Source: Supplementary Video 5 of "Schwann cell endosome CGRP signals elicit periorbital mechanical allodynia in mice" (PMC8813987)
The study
The authors ask how the neuropeptide CGRP acts on Schwann cells, where in the cell its receptor (CLR/RAMP1) signals, and whether this matters for facial touch sensitivity in mice.

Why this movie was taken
It is one of a set following fluorescent CGRP in live cultured primary human Schwann cells under different treatments. Here the cells were preincubated for 30 min in hypertonic sucrose (0.45 M), a treatment used to interfere with clathrin-mediated endocytosis. Left panel: TAMRA-CGRP alone (red). Right panel: TAMRA-CGRP merged with Rab5a-GFP, an early endosome marker (cyan, labelled Endosomes). Confocal imaging; the methods give one image every 15 s. The printed clock runs from -02:00 to 30:00 min: a 2 min baseline, then TAMRA-CGRP (1 µM by the frame label) is added and stays in the bath. White outlines appear in the last frame; their meaning is not explained. Scale bar 20 µm.

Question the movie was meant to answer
Where does TAMRA-CGRP go over 30 min in sucrose-treated cells, relative to the Rab5a-GFP endosomes?

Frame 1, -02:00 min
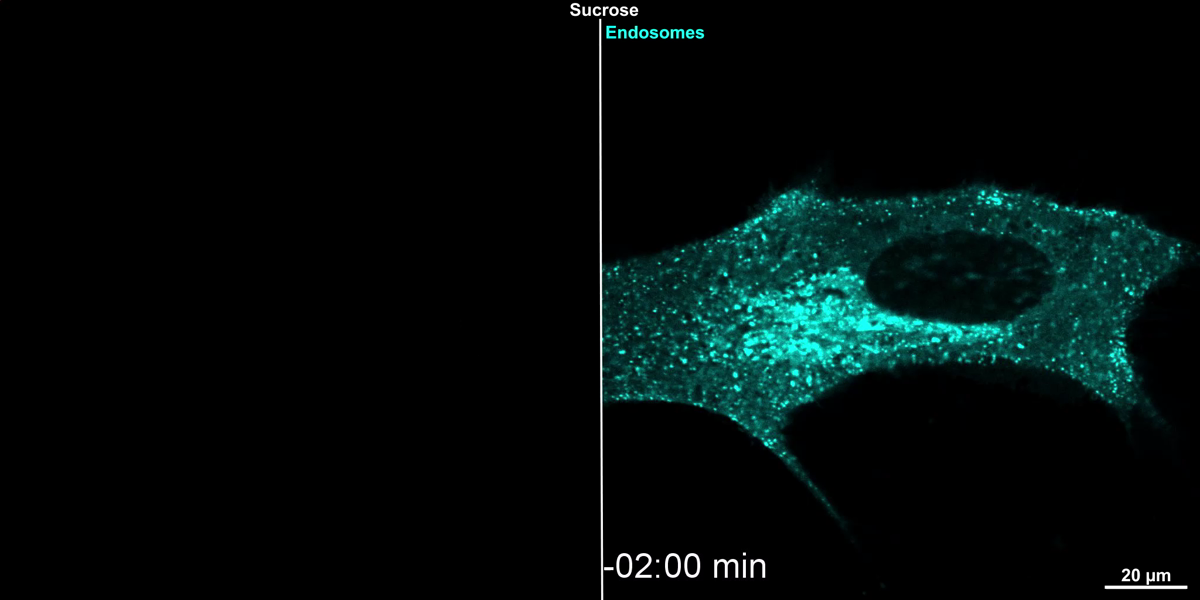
This human Schwann cell is at baseline, already 30 min into hypertonic sucrose but not yet given CGRP: the TAMRA panel is empty, so any later signal can be credited to added peptide rather than autofluorescence. CGRP, released by sensory nerve endings, binds CLR/RAMP1, a Gs-coupled receptor that raises cAMP. In other cell types the occupied receptor recruits β-arrestin, enters clathrin-coated pits, is pinched off by dynamin and reaches Rab5a-positive early endosomes within minutes, where it can keep signalling. Hypertonic sucrose is classically thought to disrupt clathrin lattice assembly, although one review counts its mechanism as unknown (PMC10036367), so the experiment asks whether bound peptide can still get from the plasma membrane to those endosomes.

The destination compartment is still there. Rab5a-GFP marks many discrete puncta, small and scattered out to the cell margins, larger and crowded beside the nucleus, probably where microtubule motors gather endosomes near the centrosome. The fainter haze between them probably is Rab5a in the cytosol, as expected for a GTPase that cycles on and off membranes, and it is largely excluded from the nucleus. The cell stays spread, with a thin process intact, so sucrose has not grossly collapsed it. Persisting endosomes do not show that uptake continues; only the ligand can test that.

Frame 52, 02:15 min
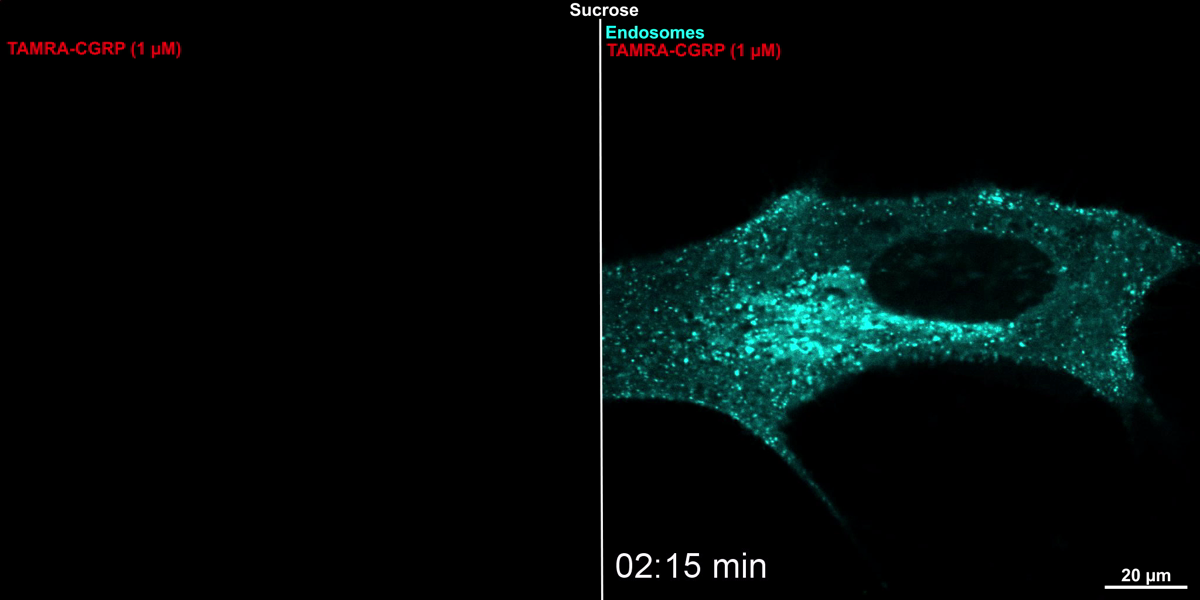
Two minutes after the clock marks CGRP addition, the Schwann cell has no detectable peptide to take up: TAMRA is absent from the medium as well as from the cell margin, the cytoplasm and the Rab5a endosomes. In the paper's vehicle-treated companion movie, TAMRA brightens the medium by 00:15, so here the peptide most likely has not reached the cell yet, although a display threshold that hides dilute peptide remains possible. Binding to CLR/RAMP1 should need only diffusion and open receptors, and sucrose is not expected to block it. Without visible supply, neither the bare surface nor the empty endosomes can be credited to an endocytic block.

The Rab5a compartment keeps its layout, peripheral puncta plus a juxtanuclear cluster. The cluster becomes slightly dimmer and less dense, but this starts before CGRP arrives, so it is probably bleaching or small focus drift rather than a response to the peptide.

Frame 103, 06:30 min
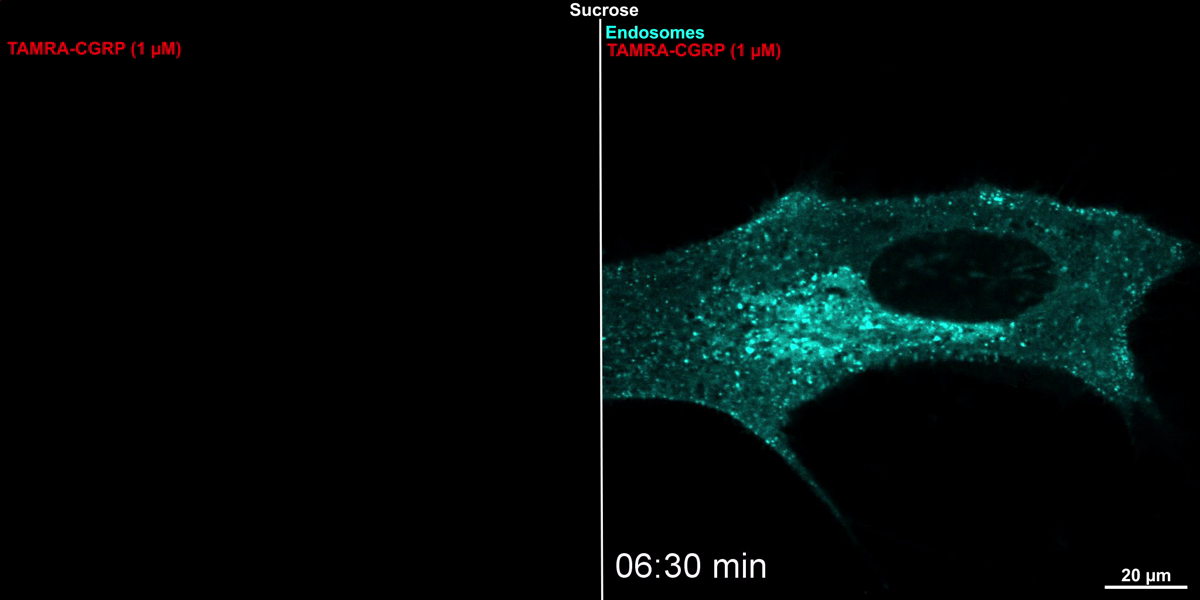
The Schwann cell still has no detectable CGRP around it or inside it, more than six minutes after the nominal addition. In other cell types, ligand-occupied CLR/RAMP1 usually reaches early endosomes on about this timescale, but that clock starts only when peptide arrives, and the medium here remains dark. In the vehicle-treated companion movie, TAMRA fills the medium by 00:15 and is still visible there at 06:30. The simplest reading is therefore delayed delivery of peptide to this field, with a signal below the display threshold as the alternative. The empty endosomes fit a sucrose block but cannot yet test it.

The Rab5a compartment keeps its juxtanuclear cluster and peripheral puncta. Small puncta shift locally, but there is no clear wave of endosomes moving inward. Rab5a-GFP dims by less than a tenth since 02:15, to a similar degree in the cluster and in the outlying cytoplasm, continuing the earlier trend and probably reflecting bleaching or focus drift rather than a CGRP response.

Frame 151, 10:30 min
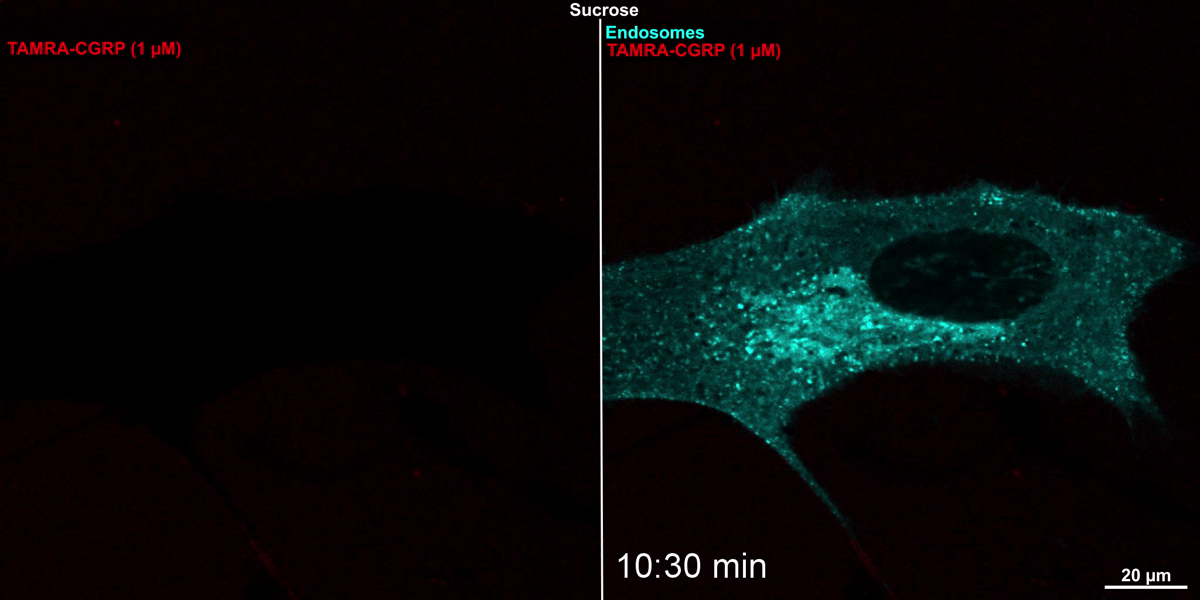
CGRP is now reaching the medium around the Schwann cell but has not visibly loaded it: a faint TAMRA haze fills the bath, and the cell body stands out as a dark silhouette. An intact plasma membrane excludes a peptide this size, so the silhouette shows little passive leakage and, at this sensitivity, no accumulated uptake. No peptide is visible on Rab5a endosomes, nor is there a continuous rim of bound peptide. A weak streak along the far end of the thin process and a few specks off the cell became visible around 09:45 to 10:00, just before the general haze, and already outshine it, as surface-adsorbed or receptor-bound peptide would. A barely detectable speck beside the juxtanuclear cluster comes up with the bath.

The haze is stronger beside the thin process than on the opposite side of the cell, as expected if peptide is spreading across the field. That favours late mixing over a display or detector change, and the effective exposure clock probably starts near here.

Rab5a endosomes keep their juxtanuclear cluster and peripheral puncta, with no visible redistribution as peptide appears.

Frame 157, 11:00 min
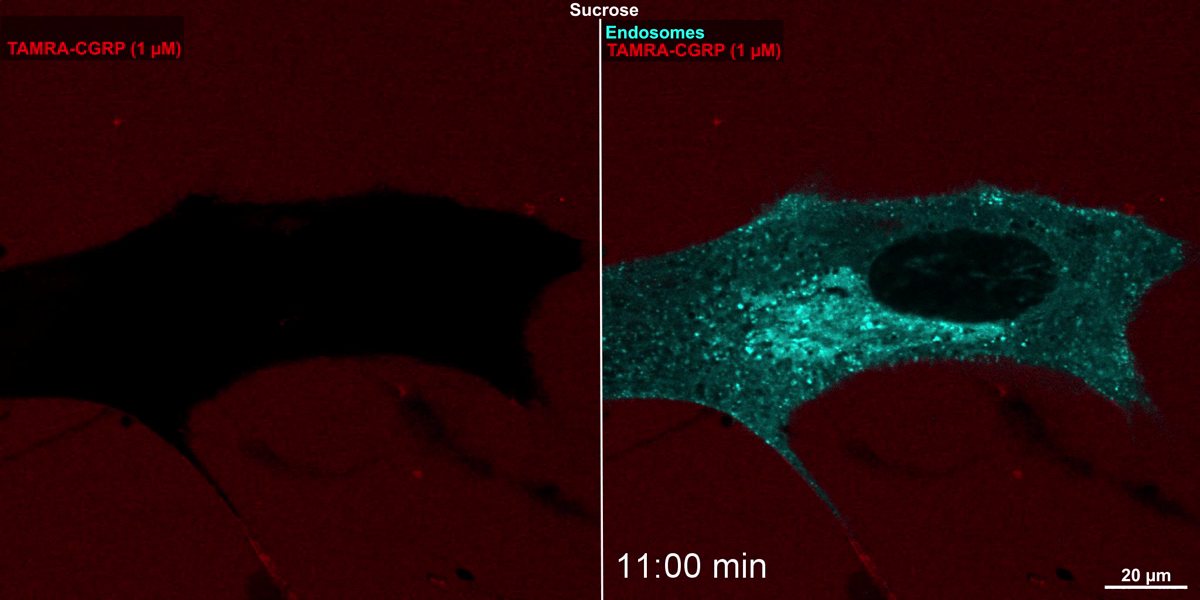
CGRP is now flooding the medium around the Schwann cell, and the cell still keeps almost all of it out. TAMRA rises across the whole bath, most steeply in the last 15 seconds, while the cytoplasm and nucleus stay dark. The earlier difference between the two sides of the cell is evening out, which favours late mixing and an effective exposure starting around 10:30. The sharper silhouette shows that the plasma membrane remains a barrier after prolonged sucrose. Dark streaks beside the cell are probably unlabelled processes of neighbours that also exclude peptide.

A faint TAMRA patch appears within the cell outline, between the nucleus and the nearby margin, where Rab5a is dim. Its diffuse shape and arrival with the bath suggest peptide in a gap under the cell or a membrane fold rather than endosomal cargo. A small curved mark beside the juxtanuclear Rab5a cluster also brightens with the bath, too early for likely vesicle delivery and without clearly matching a Rab5a punctum; it may be a deep invagination. The thin-process streak outshines the bath, but no bound rim is visible around the cell body.

Rab5a endosomes hold their layout without acquiring visible peptide, but seconds of strong exposure cannot yet test the block.

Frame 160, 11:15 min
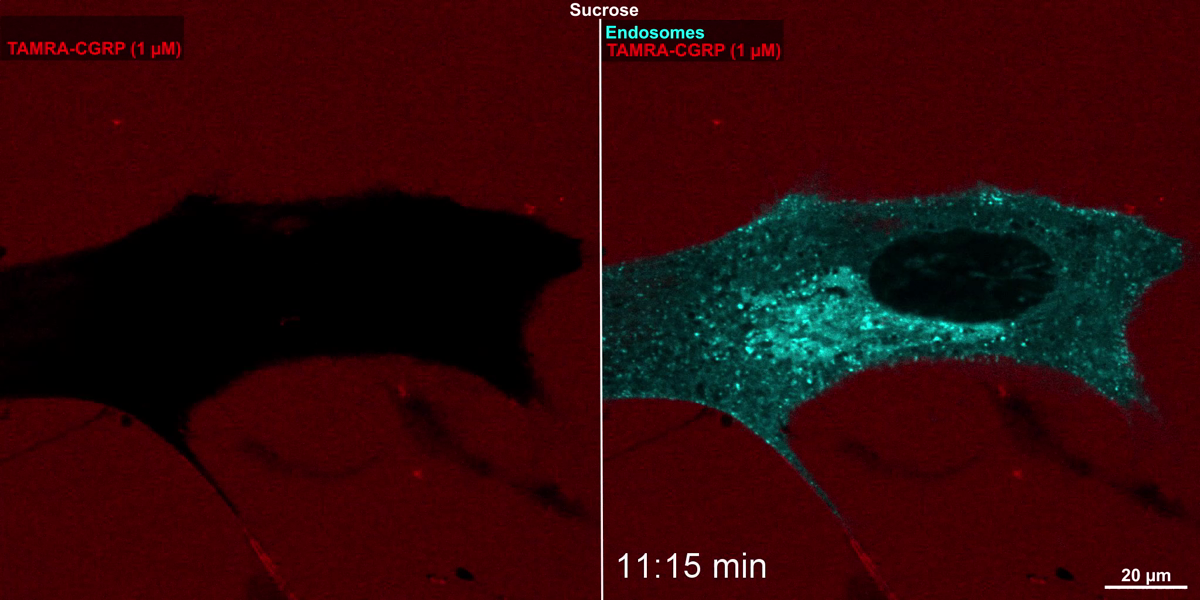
CGRP keeps rising in the medium around the Schwann cell, and the cell body and nucleus still exclude nearly all of it. Bath TAMRA climbs clearly in 15 seconds and is now almost equal on all sides of the cell, too fast and too even to reflect anything the cell is doing, so peptide is probably still mixing in. Strong exposure has lasted less than a minute.

The faint patch between nucleus and margin stays in place and brightens with the bath. That supports fluid in a membrane fold or under-cell gap, since endosomal cargo should form discrete, moving puncta. The distal thin process carries a stronger TAMRA streak that clearly outshines the bath; trapped medium alone could not do that, so peptide is probably bound or adsorbed there.

The curved mark beside the juxtanuclear Rab5a cluster also brightens in place with the bath and remains dimmer than it, as a pocket open to the medium would. A vesicle is possible, but the mark does not clearly coincide with a Rab5a punctum. The Rab5a endosomes otherwise keep their layout and show no visible loading.

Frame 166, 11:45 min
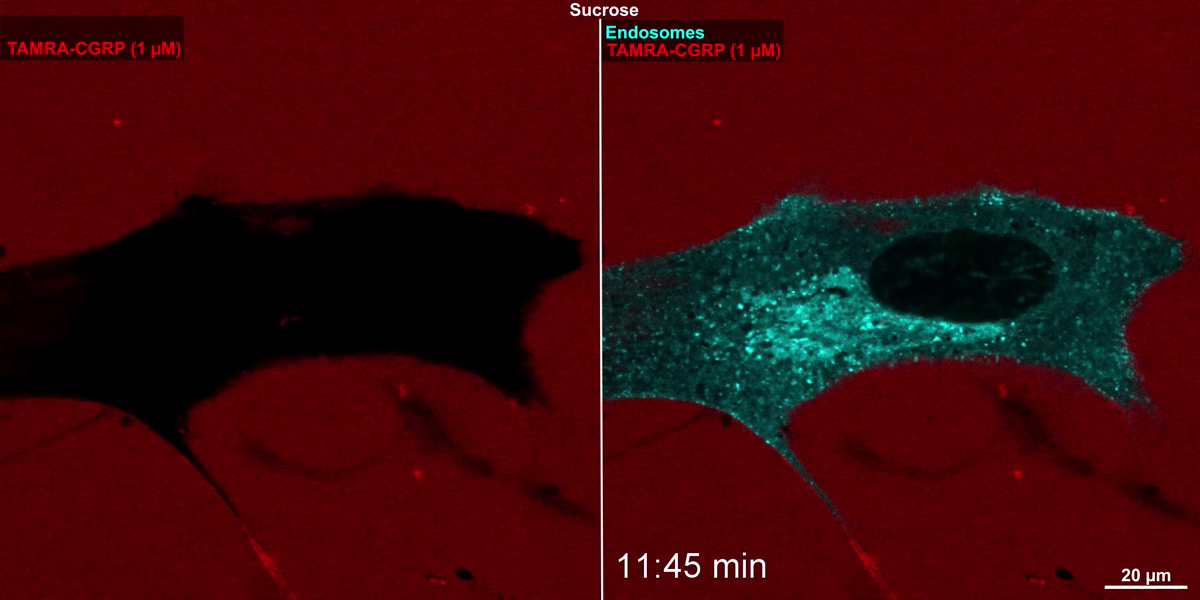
The medium around the Schwann cell is still gaining CGRP, and the cell still keeps it out of its Rab5a endosomes. Bath TAMRA rises evenly across the field over these 30 seconds, as late mixing would do, while the nucleus and thick cell body stay dark. The patch between nucleus and margin brightens in place, and a similar faint haze now shows over the Rab5a-poor outer cytoplasm, at the end of the cell away from the nucleus. Both remain diffuse and dimmer than the bath, so they probably are medium above or below thin parts of the cell, sampled by the optical section, rather than uptake.

The distal thin process differs: its TAMRA streak keeps strengthening and still exceeds the bath, so peptide is probably concentrated there by receptor binding or nonspecific adsorption. Specks off the cell also outshine the bath, so adsorption is plausible.

The juxtanuclear mark brightens with the bath, still dimmer than it and without clear Rab5a overlap. Barely a minute into strong exposure, the block remains untested.

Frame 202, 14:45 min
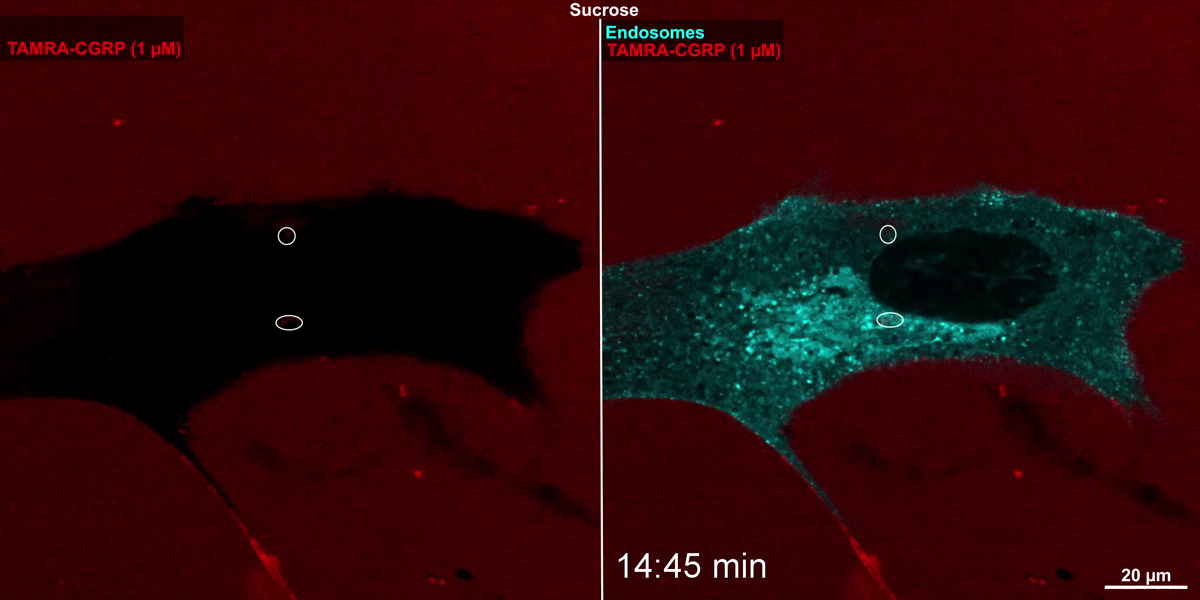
The Schwann cell is still not loading its Rab5a endosomes with CGRP, about four minutes after peptide became plentiful around it. Bath TAMRA peaks near 12:30 and by 14:45 has fallen by about a third. The haze over the thin cell end and, more weakly, the Rab5a-GFP strands over the nucleus dim as well, so a slightly lower optical section probably accounts for part of the fall; dilution as mixing finishes or bleaching could add to it.

The diffuse patch between nucleus and margin fades with the bath, supporting medium in a fold or gap. The juxtanuclear mark does not: after brightening until about 12:15 it holds its place and strength, and is now at least as bright as the surrounding medium. It therefore probably contains membrane-bound peptide in a pocket, or peptide in a stationary vesicle, rather than free medium alone. White outlines now enclose this mark and a compact spot at the nuclear side of the patch, probably as candidate internal signals; neither clearly matches a Rab5a punctum. The thin-process streak and off-cell specks also hold while the bath dims, as bound or adsorbed peptide should.

A handful of very faint TAMRA specks appear over the cell body from about 12:30, one of them over the nucleus. Some lie beside Rab5a puncta, but they stay in place and do not multiply. The Rab5a cluster and peripheral puncta keep their layout. This fits a clathrin block but does not prove one.

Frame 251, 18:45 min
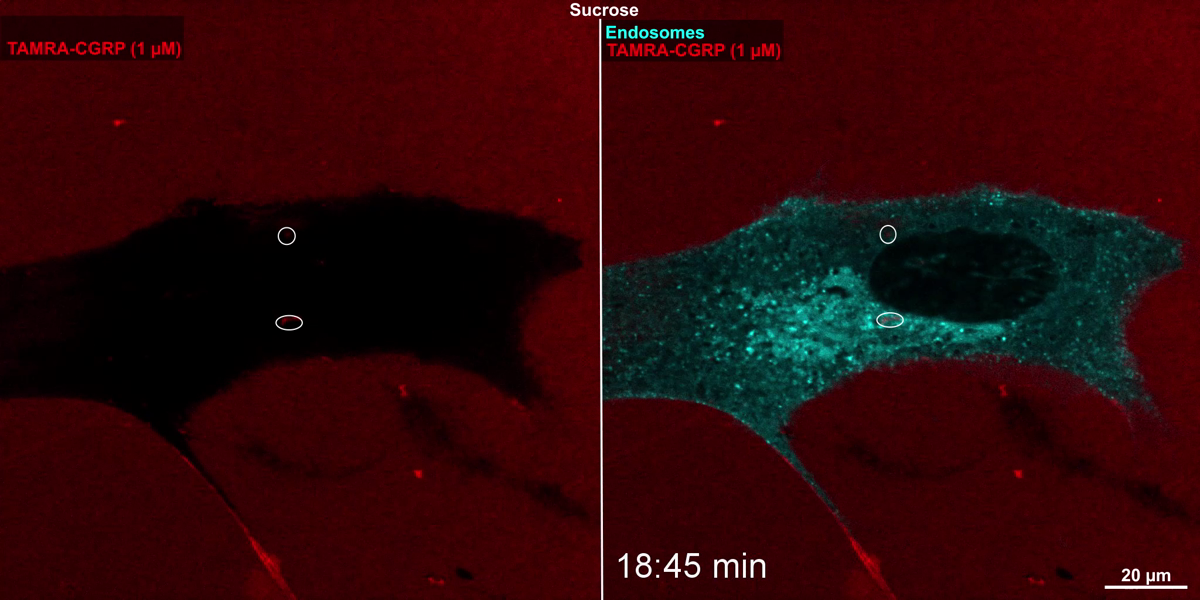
The Schwann cell now has about eight minutes of abundant CGRP behind it and still has no visible build-up of peptide in its Rab5a endosomes. In the vehicle-treated companion movie, a similar exposure leaves dozens of TAMRA spots, most of them overlapping Rab5a; here only a handful of very faint, fixed specks show. The contrast favours impaired uptake, although the cells and imaging settings may differ. Supply is not the limit: bath TAMRA dips around 15:15 and recovers by 17:00, together with the Rab5a strands over the nucleus and the haze over the thin cell end, so most of this waver is probably focus.

The juxtanuclear mark brightens abruptly near 17:00 and by 18:45 is more than half again as bright as at 14:45 and well above the bath. Medium in an open pocket cannot outshine its source, so peptide is being concentrated there, bound to a membrane pocket or held in a vesicle. It neither moves nor spreads into a field of puncta.

The compact spot beside the patch does the opposite of the bath, sharpening near 15:15 and fading again by 18:45, while the specks over the cell body fade and return. These sites therefore probably lie at different heights. Rab5a-GFP dims by about a tenth in cluster and outer cytoplasm alike, probably by bleaching, and keeps its layout.

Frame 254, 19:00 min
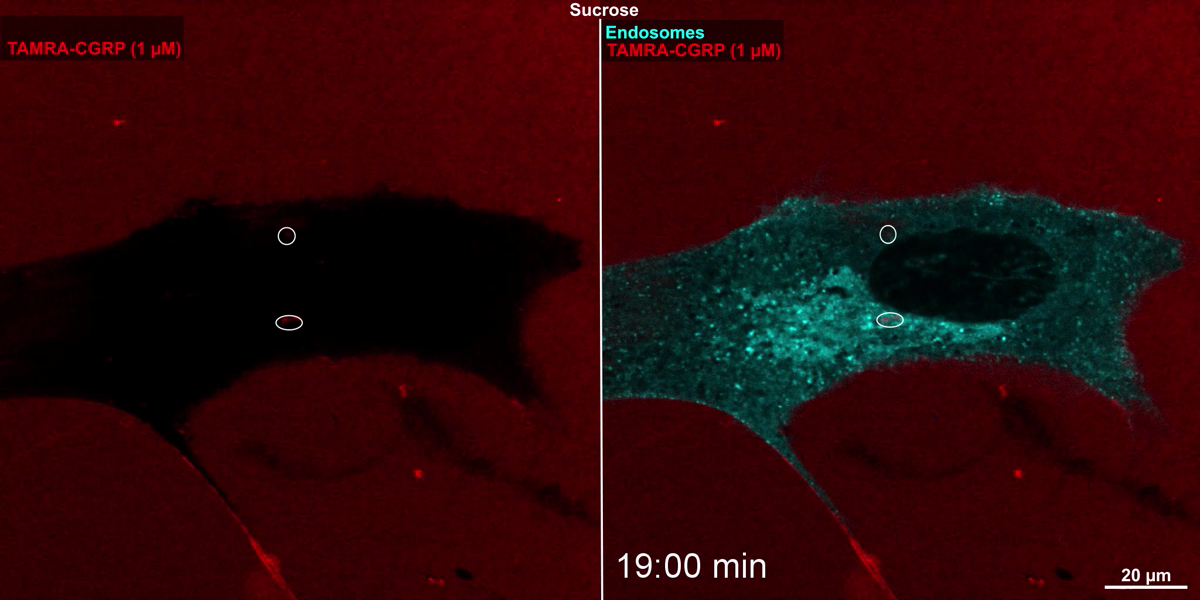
The Schwann cell does not visibly change in these 15 seconds: its Rab5a endosomes still gain no CGRP while the peptide around it stays plentiful and nearly steady. Such a short interval adds little to the case for a clathrin block. It does show that the cell is not in a sudden burst of uptake.

The juxtanuclear TAMRA mark keeps its place and strength, in a small Rab5a-poor spot within the bright cluster, and remains brighter than the medium. An early endosome carrying cargo would be expected to show Rab5a there, so peptide bound in a membrane pocket fits better, although a vesicle lacking Rab5a is not excluded. The outlined site between nucleus and margin holds only weak signal.

Faint Rab5a-GFP strands cross the otherwise dark nucleus and hold their shape, probably cytoplasm in folds of the nuclear envelope. A barely detectable TAMRA speck lies beside one of them and weakens slightly. It could be peptide in a membrane fold above the nucleus, and it is too weak to read as uptake.

